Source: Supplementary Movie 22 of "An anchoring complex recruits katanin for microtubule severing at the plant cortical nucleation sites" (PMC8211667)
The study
The authors film cortical microtubules in living interphase Arabidopsis thaliana cells and test how proteins at microtubule nucleation sites (Msd1, Wdr8) and the microtubule-severing enzyme katanin affect daughter microtubules formed on the side of existing mother microtubules.

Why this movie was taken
It follows a nucleation site in the katanin p60 mutant ktn1, which lacks normal severing activity. mCherry-TUB6 (tubulin, shown green) labels microtubules; MZT1-GFP (shown magenta) labels the γ-tubulin ring complex, the nucleation complex. Spinning disk confocal, most likely a cotyledon pavement cell. One panel, one frame every 2.5 s, with the printed clock running from -30.0 to 802.5 s; time zero is probably the appearance of the MZT1 particle, as in the companion figure. Arrowheads are the authors' annotations for the MZT1 particle position. The scale bar is unlabelled, probably 2 µm as in the companion figures.

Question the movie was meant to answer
In a cell without katanin p60, what happens over time to a daughter microtubule and to the MZT1 signal at its nucleation site?

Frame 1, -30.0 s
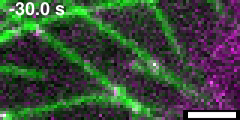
The cortical microtubules of this interphase cell form an array just under the plasma membrane, organised without a centrosome. In plants, γ-tubulin ring complexes are recruited mostly to the sides of existing microtubules, where they template daughters that either branch off at roughly 40° or run parallel to the mother. MZT1, a small subunit of the complex, marks these sites; Msd1 and Wdr8 also localise there. Katanin normally cuts the daughter at its base, freeing its minus end to move while the complex leaves or is recycled. In ktn1 that cut should be largely missing, so the movie asks whether the daughter stays anchored and whether MZT1 stays with it.

At 30 s before the probable arrival of the tracked particle, the array is already built: several long mother microtubules run obliquely and roughly parallel, with others meeting or crossing them at an angle. MZT1 puncta sit on this lattice, one midway along an oblique microtubule and others where microtubules meet, probably older nucleation sites with their complexes still attached, although one frame cannot separate a branch from a crossing. The diffuse MZT1 signal at one side is probably cytoplasmic or out-of-focus complex. No arrowhead marks a particle yet, so this is the baseline before the event.

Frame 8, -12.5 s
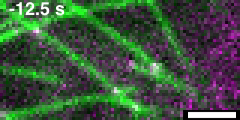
The array keeps remodelling at its microtubule ends while the nucleation complexes mostly stay put. The free end of the short microtubule on the left advances into open cortex by about 0.7 µm over 17.5 s (if the bar is 2 µm). That is roughly 2–3 µm/min, slightly slow but plausible for a polymerising plus end. Loss of katanin p60 would not be expected to stop such growth, since katanin cuts the lattice rather than driving tip assembly.

MZT1 puncta persist at the upper junction, midway along the oblique mother and, with some flicker, at the lower junction. There, a short tubulin stub now projects beyond the mother; it could be a new daughter or the tip of the lower microtubule crossing over. Beside the oblique mother, MZT1 becomes clearer at the outer end of a short microtubule, consistent with a complex capping its minus end. None of these is arrowed, so the tracked event has not begun.

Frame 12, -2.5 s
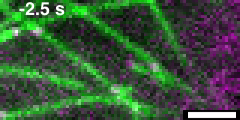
The short microtubule on the left has moved into fast polymerisation. Its free end advances about 1.1 µm in 10 s (if the bar is 2 µm), roughly 6–7 µm/min. It lengthens in every frame without shrinking back, pointing toward the region where the oblique mother and lower microtubule meet. That is more than twice the earlier average, which may have included a pause, and it makes a dynamic plus end the likely reading. Tip assembly therefore works well in this ktn1 cell, so any defect in releasing a daughter need not come from poor growth.

MZT1 stays at the upper and lower junctions and on the oblique mother, varying in brightness without clear displacement, as expected for attached complexes. The tubulin stub at the lower junction brightens but does not elongate, so it is not yet convincing as a growing daughter. The short microtubule beside the mother is also clearer, with MZT1 still at its outer end. No particle is arrowed yet.

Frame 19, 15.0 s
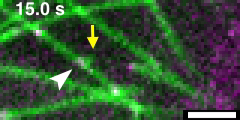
A γ-tubulin complex has docked on an existing microtubule and has probably begun to template a daughter. An MZT1 punctum appears at 0 s on the side of the left-hand oblique mother, where no distinct particle stood 2.5 s earlier, and it stays within about a pixel of that spot to 15 s. That persistence suggests stable recruitment rather than a passing visit. By 10 s, tubulin bulges from the mother beside the MZT1 signal, and by 15 s the authors' second arrow has moved outward with this nub. The lag of 5–10 s probably covers activation and assembly of enough lattice to resolve. The nub diverges from the mother, which favours a branch, but it is too short for a reliable angle. Early nucleation thus appears to proceed without katanin p60; release has not yet been tested.

The growing microtubule on the left has meanwhile reached the lower microtubule and merges with it at a shallow angle, as expected for plant microtubules that bundle on contact.

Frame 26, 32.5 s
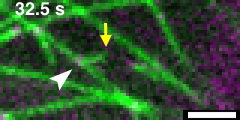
The daughter at the tracked site is now clearly a branch, growing from an MZT1-marked complex that still holds its base to the mother. Its tip moves outward fairly steadily by 0.5–0.6 µm in 17.5 s (if the bar is 2 µm), about 2 µm/min. It leaves the mother at roughly 50°, somewhat wider than the usual 40°, though this is uncertain over a 1 µm length. MZT1 dims towards 32.5 s but does not shift, so the base appears anchored. In wild type, katanin release generally comes later than this, so the mutant defect is still untested.

From about 20–25 s, a second microtubule emerges beside the MZT1 punctum at the upper junction and reaches about 1.5 µm by 32.5 s, probably nucleated by that older complex. MZT1 at the lower junction largely fades after 17.5 s; the complex may have detached, but defocus could also explain it.

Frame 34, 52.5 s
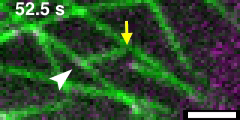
The daughter at the tracked site keeps polymerising from an anchored base, and its growing end meets the next oblique microtubule by 50–52.5 s. Its tip advances about 0.9 µm (if the bar is 2 µm), slowly until 40 s and then at roughly 3 µm/min. It approaches at about 55–60°, an angle at which plant plus ends typically cross or undergo catastrophe rather than bundle; the outcome is not yet visible. MZT1 brightens at the base at 40–45 s, then dims without moving, so the earlier dimming did not mean the complex had left. The daughter remains joined to its mother, but release may simply not be due yet.

Elsewhere, the daughter from the upper junction reaches the microtubule below it. The lowermost microtubule loses about 1 µm of its inner end after 42.5 s, probably by rapid depolymerisation, and the nearby bundle thins. MZT1 is visible again at the lower junction, making the detachment I suggested earlier less likely than fluctuation or defocus.

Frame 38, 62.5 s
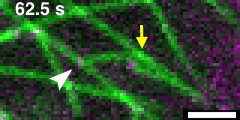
The daughter at the tracked site has turned at its encounter instead of stopping: its growing end now runs close beside the oblique microtubule, advancing about 0.6 µm in 10 s (if the bar is 2 µm), nearly 4 µm/min. Its outer part swings from a steep, straight approach at 52.5 s to a bent, flatter course by 60–62.5 s, while tubulin brightens where the two overlap. Bundling is the likely reading, with crosslinkers such as MAP65 probably zippering them together, and the daughter's flexible free length would let it bend despite the steep angle. The tip's path is still slightly flatter than the partner's axis, and a short microtubule with MZT1 at its inner end lies alongside, so a shallow crossing cannot yet be excluded. MZT1 persists at the daughter's base without clear displacement, so there is no release.

The upper-junction daughter instead crosses the microtubule below and now projects about 1 µm beyond it. The lowermost microtubule keeps depolymerising, losing over 2 µm, mostly by 57.5 s; such rapid shrinkage does not require katanin.

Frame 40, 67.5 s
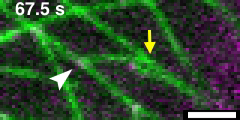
The tracked daughter keeps lengthening along its partner while its base stays fixed. The authors' tip arrow advances about 0.4 µm in 5 s (if the bar is 2 µm), in two similar steps, or roughly 5 µm/min. That is slightly faster than before, so bundling has not slowed its plus end. The free span flattens and straightens, probably as more of it zippers onto the partner. MZT1 remains at the base, as does the punctum beside the partner, so there is still no sign of release.

The left-hand microtubule that had merged with the lower part of the mother now appears to undergo catastrophe. Its bridging segment fades by 65 s and is nearly gone by 67.5 s, leaving a free end to the left of the upper-junction daughter. Losing about 3 µm from one end would require over 30 µm/min, so both ends may have shrunk, or defocus may contribute. The mother remains intact, and the upper-junction daughter continues growing past the crossing.

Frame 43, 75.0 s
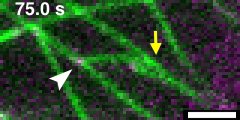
The tracked daughter keeps growing along its partner, but more slowly. The authors' tip arrow advances about 0.25 µm in 7.5 s (if the bar is 2 µm), roughly 2 µm/min, less than half the previous rate and within ordinary plus-end variability. MZT1 holds its position at the base and is clear again at 75 s, with the daughter still joined to the mother. The complex has therefore stayed through the whole bundling episode, consistent with absent severing, though still not proof of it.

The remaining left-hand microtubule dims along its length at 70 s and is gone by 72.5 s. That pattern makes detachment from the cortex a stronger possibility than my catastrophe reading alone. The upper-junction daughter then straightens, its outer part swinging about 0.2 µm toward the mother, probably because a contact with the lost microtubule no longer holds it. MZT1 at the lower junction fades again, but its earlier return argues against calling this departure.

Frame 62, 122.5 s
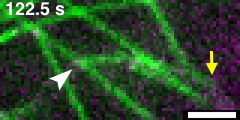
The tracked daughter picks up speed and leaves the partner it had joined, with its base still held at the mother. Its tip, followed with the authors' arrow, advances about 2.5 µm in 47.5 s (if the bar is 2 µm), at roughly 2 µm/min until 90 s and then near 4 µm/min. This path is shallower than the partner's axis, and faint tubulin bridges the gap to the next microtubule by 115 s. By 122.5 s the daughter has reached that microtubule and apparently passes beyond its previously visible end, although growth of the neighbour itself could contribute. The earlier bundling was therefore partial or temporary, and the daughter may instead have crossed its partner at a shallow angle.

MZT1 fluctuates but remains within a pixel or two of the nucleation site, and tubulin still joins daughter to mother there. In two companion movies of this study, daughters come free roughly 45 s and 3 min after they appear, so two minutes of attachment is suggestive of impaired severing but not yet outside that range.

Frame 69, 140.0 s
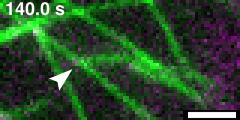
The tracked daughter's plus end pauses while its base stays anchored. The tip does not advance measurably from 122.5 to 125 s, and although it is no longer arrowed after that, tubulin still runs as a separate thin strand, clear of the partner, out to about the same place at 140 s. The daughter has therefore neither shrunk nor clearly grown, as in the pauses common at plant plus ends. MZT1 flickers at the nucleation site, weaker by 137.5–140 s but not displaced. Tubulin still spans from mother to partner, though more faintly near the base at 140 s, so the complex has probably not left and release is not apparent at 140 s.

The upper junction changes more. From 135 s, diffuse tubulin appears beside the microtubules there, and by 140 s a thick, continuous bundle joins the left-hand microtubule to the junction. A neighbouring microtubule has probably zippered in, since this quick gain along a whole stretch fits lateral capture better than tip growth alone. MZT1 also sharpens there at 135–140 s without moving, suggesting a retained or replenished complex, although focus could contribute.

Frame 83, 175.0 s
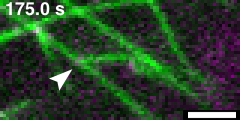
The tracked daughter stays rooted at its nucleation site almost three minutes after MZT1 arrived, so this branch has clearly not been released. Tubulin joins it to the mother in each view, and MZT1 stays in place, brighter at 157.5 and 170 s. The faint base at 140 s was therefore flicker, not early detachment. Persistent attachment strengthens the case for missing severing.

The upper-junction daughter, by contrast, is lost from its outer part inward. It is continuous at 170 s, but by 175 s about 3 µm within view has gone (if the bar is 2 µm), leaving a short stub beside MZT1. Catastrophe back toward an anchored minus end fits, but over 30 µm/min is very fast, so lifting off the cortex may contribute.

The thick bundle left of that junction thins by 152.5 s, so the association I inferred was short-lived. The lower-left microtubule recedes by 145 s, then regrows after about 170 s, showing that turnover continues without katanin.

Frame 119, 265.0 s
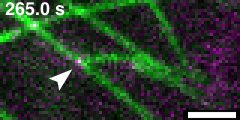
The tracked daughter remains attached to its nucleation complex more than four minutes after MZT1 arrived. MZT1 stays on the mother and is conspicuous at 220, 250 and 265 s, while tubulin still joins this base to the partner, although patchily at 265 s. Its outer strand also keeps much the same length, so the plus end is still pausing. That long hold fits missing severing well.

The upper-junction daughter has meanwhile disappeared completely: its stub and the MZT1 spot at its base are both gone by 190 s. This is consistent with a complex leaving once its daughter has depolymerised, a route out that needs no katanin, although flicker could hide a weak signal. A new MZT1 spot settles just along the neighbouring microtubule from about 200 s. Between about 240 and 255 s it shifts 0.4–0.5 µm toward the junction (if the bar is 2 µm) and then stays there. The steady shift favours one complex being carried along, perhaps with a sliding or shortening microtubule, over a second recruitment. No resolved daughter follows yet.

The lower-left microtubule grows about 1.5 µm by 220 s, roughly 2 µm/min, then almost vanishes from view by 235 s, probably through catastrophe. Plus-end turnover thus continues while the tracked base stays fixed.

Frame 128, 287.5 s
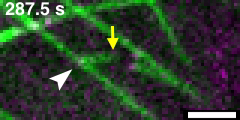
The tracked daughter has undergone catastrophe and is being dismantled from its plus end back toward a base that still holds. The retreating end, followed with the authors' arrow, moves back about 0.65 µm from 272.5 to 275 s (if the bar is 2 µm), 2.5 µm by 280 s and a further 0.9 µm by 285 s, roughly 16, 30 and 10 µm/min. By 287.5 s it has stalled, leaving a stub of about 1.3 µm. This could be a pause or the start of a rescue.

The retraction starts close to where the tip stopped at 125 s and clears the partner by 285 s, opening a gap between the two. The daughter had therefore stayed paused at full length for well over two minutes before shrinking.

MZT1, though dimmer, remains at the junction with the stub. Loss from the outer end, with no detachment at the base, is what plus-end depolymerisation produces, and it does not require katanin. Meanwhile another γ-tubulin complex docks on the partner near where the daughter met it: MZT1 appears there at about 270–272.5 s, then flickers. Whether the tracked complex outlasts its daughter is now the question.

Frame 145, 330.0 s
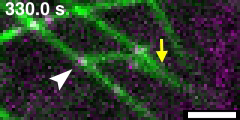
The tracked daughter has been rescued: its stub stops shrinking and returns to polymerisation while MZT1 still holds its base. The tip, followed with the authors' arrow, barely advances until 295 s, then grows at about 3 µm/min (if the bar is 2 µm) to the partner by about 310 s, and at roughly 4 µm/min after that. The stall at 287.5 s was therefore the turning point. Because the stub never vanished, this is regrowth of the same microtubule rather than a new nucleation. CLASP is known to promote such rescues, but nothing here identifies the cause.

On reaching the partner, now at only about 40°, the new tip turns and follows its axis, probably zippering onto it again.

MZT1 flickers but stays at the nucleation site, with tubulin joining daughter to mother at 330 s. Attachment has thus survived a catastrophe and rescue over five and a half minutes, as expected if severing is missing. Whether the complex outlasts its daughter remains untested, since the daughter was never fully lost.

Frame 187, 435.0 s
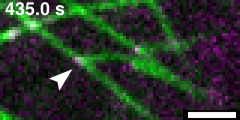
The tracked daughter resumes polymerisation along its partner while staying rooted at its nucleation complex, now more than seven minutes after MZT1 arrived. Its tip, followed with the authors' arrow, advances about 1.7 µm between 330 and 360 s (if the bar is 2 µm), roughly 3–3.5 µm/min. It keeps closer to the partner's axis than it did before the catastrophe, so bundling is more convincing this time. After 360 s its tip lies at the far end of the bundle and can no longer be separated from the partner's own end. The shared stretch is thick, as expected if both run through it.

MZT1 remains at the base in each view, and tubulin still joins daughter to mother through a gently curved span, so there is no sign of release.

By about 340 s, faint tubulin links the partner's MZT1 punctum to the right-hand microtubule, and later appears to extend past it: probably a new daughter nucleated there. MZT1 lower on the mother disappears by about 350 s with no resolved daughter, suggesting an unproductive complex that left, so complexes can probably dissociate without katanin.

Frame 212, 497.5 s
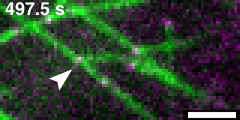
The tracked daughter is still held at its nucleation site more than eight minutes after MZT1 arrived. MZT1 fluctuates there without moving and is sharp again at 487.5–497.5 s. Tubulin still spans from mother to bundle, though more faintly at 497.5 s, which is within earlier flicker. The bundle's far end does not clearly advance, so growth there may be paused or balanced by loss.

The partner's MZT1 site now carries a convincing branch: tubulin runs continuously from it to the right-hand microtubule and beyond, supporting the new daughter I suggested.

That right-hand microtubule depolymerises between 445 and 455 s, its lower end retreating past the branch and then upward out of view. At 452.5 s MZT1 appears close to its retreating end and stays behind, brightening to 462.5 s after the microtubule has gone. Tubulin then extends from this spot, reaching the branch by about 467.5 s and emerging beyond the bundle by about 497.5 s, some 4 µm/min. The complex has probably templated a new microtubule just as its mother vanished, although regrowth of a capped fragment is possible.

MZT1 fades at the upper junction by 477.5 s but persists just beside it from 455 s. It also docks lower on the mother from about 440 s, some 0.6 µm nearer the tracked site than the earlier spot and without a resolved daughter, so recruitment continues without katanin.

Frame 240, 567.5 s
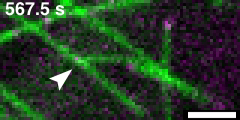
The tracked daughter is still anchored more than nine minutes after MZT1 arrived. MZT1 dims at 545–555 s but keeps its position, and tubulin runs continuously from mother to bundle at 567.5 s.

The neighbouring branch on the partner microtubule ends differently. Its outer end retreats from 517.5 to 525 s, by more than 1 µm (if the bar is 2 µm), while MZT1 still marks its base; by 527.5 s most of the remaining branch and the MZT1 are gone. The daughter thus shrinks back from its plus end first and its complex dissociates at or near the end of that collapse. Like the loss at the upper junction, this suggests a way off the lattice that need not involve severing.

On the right, MZT1 stays fixed at the upper end of the new microtubule while its tubulin extends past the bundle, reaching the edge of view by about 520 s. This strengthens the reading of a minus end held at its complex with a plus end growing away, here with no visible mother.

At lower left, a different microtubule enters from the edge at about 522.5 s, on another course from the one lost earlier, and crosses the corner of the view by 537.5 s. Its end advances at roughly 13 µm/min from 530 to 535 s, faster than other growth here, so lateral landing may add to polymerisation.

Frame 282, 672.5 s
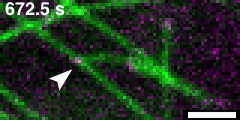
The tracked daughter is still held at its nucleation complex more than eleven minutes after MZT1 arrived, which continues to fit missing katanin release. MZT1 weakens around 585 s and looks diffuse at 602.5–620 s, then sharpens in the same place at 637.5 and 672.5 s. The complex has therefore probably stayed put, although exchange of its molecules cannot be excluded. Tubulin spans from mother to bundle as a thin, continuous line at 637.5 s. It is patchier at 672.5 s, but no more so than in earlier flicker, and no free minus end moves away.

MZT1 also persists at the inner end of the short microtubule lying beside the partner, where it has sat since the start of the movie. The bundle next to it brightens by 585 s and looks broader by 672.5 s, perhaps because this complex has templated another microtubule running parallel to the bundle, although looser packing is also possible. The bundle's far end shows no clear net growth.

The mother's lower end extends out of view by 585 s, so its plus end is probably still polymerising. The microtubule on the right keeps MZT1 at its upper end, as expected for a stably held minus end.

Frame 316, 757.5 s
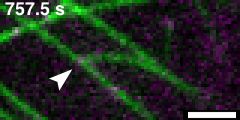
The tracked daughter keeps its hold, at an MZT1-marked base more than twelve and a half minutes after nucleation, while the short microtubule beside its bundle is lost. That short microtubule's inner stretch fades together with the MZT1 at its end between 717.5 and 722.5 s, and the bundle thins from there. Here tubulin and complex vanish within about 5 s of each other, so either could have gone first; loss at the minus end is likely, since the inner end empties. The long partner microtubule continues unbroken. The daughter now stands out as a curved span running into it.

On the right, the MZT1-marked microtubule shrinks from its outer end: the part beyond the bundle goes by 755 s, and the part between bundle and MZT1 fades by 757.5 s, with MZT1 weakened but still there. That order fits plus-end depolymerisation toward a retained minus-end complex.

Lower on the mother, MZT1 docks at about 680 s, and a second spot appears about 0.4 µm further along (if the bar is 2 µm) at about 705–710 s. The two coexist until the first fades near 735 s, so these are probably two complexes rather than one that moved. The second is brightest near 740 s, then dims, with no resolved daughter.

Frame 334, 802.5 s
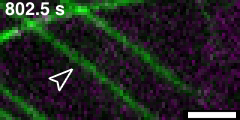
The tracked daughter finally comes off its nucleation site and is lost from its base outward, nearly 13 minutes after MZT1 arrived. At 765 s the authors mark a freed inner end with MZT1 still on the mother, but the gap is then no deeper than earlier flicker. MZT1 drops sharply at 767.5 s, where the arrowhead turns open, and is absent by 770 s, when over 1 µm (if the bar is 2 µm) of the daughter's base is clearly missing. Detachment and loss of the complex therefore fall within about 5 s, and their order is not firmly resolved. The exposed minus end, followed with the arrow, recedes about 1.4 µm and then 1.3 µm in successive 7.5 s steps, roughly 11 µm/min, and merges into the bundle by 780 s. The far end does not advance to match, so depolymerisation is likelier than sliding.

My earlier wording of "missing" release should become strongly delayed. Msd1–Wdr8 is known to tether daughter minus ends at these sites, and without it they come off even when katanin is absent (PMC10095862), so a spontaneous failure of this tether could explain the detachment; uncapping, breakage or residual severing could too.

MZT1 lower on the mother also disappears by 770–772.5 s, but it persists near the upper junction, so defocus alone is unlikely. The mother remains continuous, and the MZT1-marked microtubule on the right has vanished.

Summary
In this cortical array, γ-tubulin complexes dock on existing microtubules and template daughters, whose plus ends grow, pause, shrink and interact with neighbours. An MZT1 particle arrived on the mother at 0 s, and a branch was resolvable by 10–15 s. The daughter reached the next oblique microtubule at 50–52.5 s, turned beside it by 60–62.5 s, then grew past it at a shallow angle until about 125 s and paused there. Meanwhile its base stayed joined to the mother beside a flickering but stationary MZT1 signal. Between about 272.5 and 285 s it shrank from its plus end to a stub, then regrew from about 295 s, still anchored, and followed the neighbour until at least 360 s. It remained attached when a short MZT1-marked microtubule beside the bundle vanished (717.5–722.5 s). Between 765 and 770 s its base separated from the mother and MZT1 disappeared from the site. The freed end receded quickly, and by 802.5 s the mother and the neighbouring oblique microtubule remained, both unbroken.

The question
Without normal katanin p60, this daughter stayed on its nucleation site for nearly 13 minutes, and MZT1 stayed there for essentially as long. The frames at 52.5, 140 and 435 s show daughter and MZT1 held at an unmoved base; 765–770 s shows both being lost, and 802.5 s the empty site. The movie answers clearly for this one site. It answers only partly for the mutant: there is no wild-type control or rescue here, so attributing the long attachment to missing severing rests on other work, which reports that daughters and their γ-tubulin complexes stay attached in katanin mutants (PMC10095862). Two companion movies of this study show daughters coming free roughly 45 s and 3 min after they appear. Release here was strongly delayed, not abolished.

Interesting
First, the daughter was rescued from a stub of about 1.3 µm (287.5–295 s). Its retained base may give a branch repeated chances to regrow, perhaps helped by CLASP. The regrowth is fairly certain, the cause unknown; imaging CLASP and measuring rescue frequency in ktn1 and clasp ktn1 would test it.

Second, detachment and MZT1 loss fell within about 5 s of each other. The authors mark a freed end at 765 s with MZT1 still present, but the gap is not clear until 770 s, so the order is uncertain. The Msd1–Wdr8 tether may have failed, the complex may have left, or the lattice may have broken. Faster imaging with Msd1 or Wdr8 as a second marker, and tubulin photobleach marks to separate shrinkage from sliding, would help.

Third, MZT1 disappeared with other daughters after they had shrunk back: at the upper junction (175–190 s), on the partner (517.5–527.5 s) and on the right (752.5–762.5 s). In the last two, the outer end went first while MZT1 still marked the base. Complexes may therefore leave after depolymerisation without severing. The tracked stub, which was rescued, kept its complex. Many sites should be scored for the order of loss.

Fourth, at 452.5 s MZT1 appeared near the retreating end of the right-hand microtubule and stayed after that microtubule had gone, and a microtubule then grew from it. A complex may thus work for minutes without a visible mother. This is probable rather than certain, because a capped fragment could have regrown; imaging the plasma membrane side at higher resolution would test it.

